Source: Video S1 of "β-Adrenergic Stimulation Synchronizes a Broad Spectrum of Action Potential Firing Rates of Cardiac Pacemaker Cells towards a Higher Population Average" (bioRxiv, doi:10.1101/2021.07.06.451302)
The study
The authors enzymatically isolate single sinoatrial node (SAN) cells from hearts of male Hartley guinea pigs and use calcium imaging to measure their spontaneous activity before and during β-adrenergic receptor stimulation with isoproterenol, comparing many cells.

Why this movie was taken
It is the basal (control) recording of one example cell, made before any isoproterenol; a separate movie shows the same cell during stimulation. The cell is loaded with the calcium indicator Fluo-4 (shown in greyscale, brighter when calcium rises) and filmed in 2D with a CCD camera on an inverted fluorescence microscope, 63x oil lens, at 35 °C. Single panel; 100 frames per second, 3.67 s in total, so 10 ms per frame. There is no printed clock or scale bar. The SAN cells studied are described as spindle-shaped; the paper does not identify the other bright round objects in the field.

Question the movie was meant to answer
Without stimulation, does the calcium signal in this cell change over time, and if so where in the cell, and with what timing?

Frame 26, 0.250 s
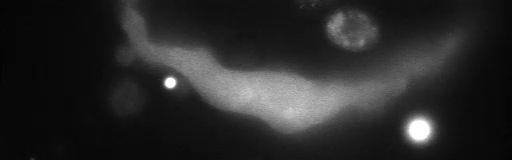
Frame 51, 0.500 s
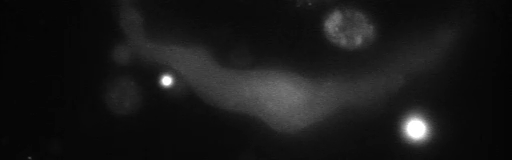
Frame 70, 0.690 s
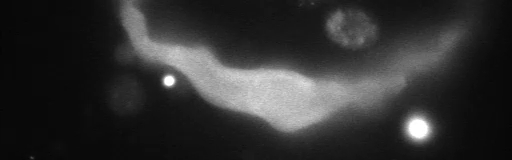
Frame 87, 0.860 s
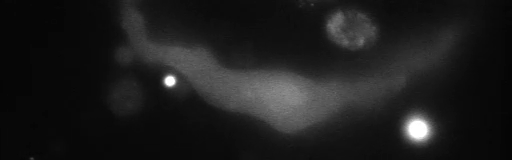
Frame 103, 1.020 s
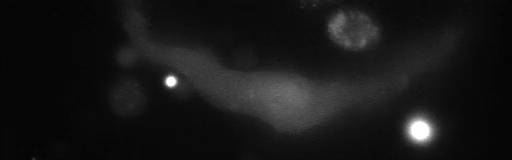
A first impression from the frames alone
Two late-release sites beside the nucleus may take turns from beat to beat. Seen in frames: late release keeps returning to two places rather than to random ones. The nucleus-bulge site stands out at 0.25, 1.25 and 2.30 s, with a further event at 3.29 s in the notes (beats 1, 3, 5, 7). The site toward the small-sphere arm dominates at 0.73, 1.78 and 2.72 s (beats 2, 4, 6). In the kymograph, whose line lies on the small-sphere side, the interior crest is weak on beats 3 and 5 and strong on 2, 4 and 6. Inference: this is the pattern expected if neighbouring store regions alternate out of phase, each recovering fully only every second beat while the whole-cell transient stays regular. The summary rejected alternans because beat 3 was strong elsewhere, but out-of-phase alternation predicts exactly that. Against it, both sites fire on beats 1 and 7, beat 6 has a second patch nearer the far arm, and seven beats are few.

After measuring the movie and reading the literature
Deep calcium hot spots skip or lag
In the one isolated guinea-pig pacemaker cell measured, three fixed spots deep in the cell released calcium shortly after the start of each beat, but were weak, late or missing in 8 of 21 site-beats, and seven beats do not show that two of the spots take turns.

The decisive tests cannot be run: this is one cell and seven beats, with no voltage, store or confocal measurement. The test that could be run on turn-taking came out against it: sites A and B are not significantly anticorrelated (r=-0.28, p=0.25).

The first reader saw late calcium release beside the nucleus and proposed two sites alternating out of phase. The sites are real. Stage jitter disturbs frames ~30-100, but after registration the cell is stable to about 0.2 px. Each action potential brightens the rim first; focal spots then appear inside from about 40 ms after half-rise, at the same places: A at the nuclear pole, B between nucleus and bulge, and C toward the far arm, which the reader missed. Beat-to-beat swings are about 8-9 times diastolic noise, while the whole-cell peak only declines. In 8 of 21 site-beats the release is weak, late or missing: A 2 of 7, B 5 of 7, C 1 of 7.

A is weak on beats 3 and 5 and strong on 2, 4 and 6, as described. B is early on 1 and 3 but then loses step, at 135, 78 and 85 ms on beats 5, 6 and 7, and its beat 6 event equals beat 5. C skips only beat 6. Some evidence for period two remains: in the most variable tiles successive beats are more opposite than in shuffled order (p=0.003, uncorrected), and odd/even is usually among the best two of 35 splits. It was reproduced in 0 of 5 other movies, though motion, masks and few beats limit those tests.

I prefer patchy inward spread of triggered release, with patches failing on their own; its mechanism is untested. Prior local discharge is a lead. At these sites it precedes 7 of 8 failures or delays and 0 of 13 on-time events with one detector, but 4 of 8 with a stricter one, all post hoc. The blind test over 220 sites is null (r=-0.09, p=0.12), S3 and S5 give the opposite sign, and B fails on beat 4 after only a minor bump.

The source paper plots this cell only as a whole-cell trace (Fig. 1A) and averages diastolic release (Fig. 5). The nearest paper opened reports late central release and out-of-phase regions in paced atrial cells. What is left as new is irregular interior release after the upstroke in one spontaneously beating SAN cell: a new case of a known kind. The authors' recordings of up to 30 s could decide between alternation and irregular skipping.

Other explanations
1) Out-of-phase local alternans (first reader). Against: A-B p=0.25; B loses step after beat 4; A and B both active in beats 1, 6, 7; a strict zigzag like A's arises in about 0.11 of random orders of seven (2x272/5040); 0 of 5 other movies. For: A's zigzag over six steps, an A-positive, B-negative odd/even map (A and B clearest in beats 2-5), joint lag-1 p=0.003. Likelihood 0.2 for true alternation at A; 0.08 for A and B in antiphase.
2) Refractoriness after a local diastolic release. Against: blind tests in this movie are null (220 sites r=-0.09, p=0.12; interior p=0.21; variable interior p=0.30; tile means r=+0.05, p=0.62); S3 and S5 give the opposite sign (r=+0.42, p=0.97; +0.29, p=0.997), S4 +0.03, S2 -0.16, p=0.06 (variable tiles +0.03, p=0.55); B fails on beat 4 with only a minor bump 120 ms before. For: at the three chosen sites a release within 100 ms before half-rise precedes 7 of 8 failures or delays and 0 of 13 on-time events with the ratio detector, but only 4 of 8 against 0 of 13 with the stricter additive detector, which misses C's skip. Thresholds and sites post hoc; two of the seven lie 5-12 ms before half-rise and may be early upstroke. S6 r=-0.32, p=0.042, the floor for 4 beats. Likelihood 0.3 as a contributing cause (overlaps the best explanation).
3) Motion, focus, bleaching or saturation: residual at most 0.2 px; stage still after frame ~110 while beats 3-7 differ; no duplicated frames; whole-cell mean peaks near 126 of 255, though saturation was not counted at the sites. 0.03.
4) Changed initiation site altering local timing: end-to-end differences in beats 1 and 2, but does not by itself give focal interior spots. 0.1.

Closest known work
Nearest: PMC9855423 (opened, passages): paced rabbit atrial cells; periphery-to-centre release, secondary late release, refractoriness; states that subcellular regions can alternate out of phase. Same: late central release and local regional differences. Differs: atrial, paced into alternans, room temperature, confocal line scan. Left as new: irregular firing of fixed interior sites after the upstroke in a spontaneously beating SAN cell without whole-cell alternans, in one cell.
PMC3695077 (opened, passages): rabbit SAN cells in 2D; stochastic beat-to-beat diastolic LCRs, SR refilling suggested as a cause. Differs: diastolic release and cycle length.
PMC5612473 (opened, passages): guinea-pig SAN cells, same 2D camera method, diastolic LCRs; passages read do not describe late release.
Not opened, so not a test: PMC5562330, PMC11592670, PMC4263367. PMC2290624, an id recalled from memory, was not available.

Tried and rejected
A-B anticorrelation: p=0.25; A-C r=-0.43, p=0.13; B-C -0.15, p=0.40. Period two at B and C: not significant. Global alternans: none. Diastolic release predicting later failure across the cell: null with two detectors, though the second did see B's releases before beats 2 and 5; opposite sign in S3 and S5. Repetition: 0 of 5 movies; S2 limited by motion and saturation. Motion artefact: rejected.

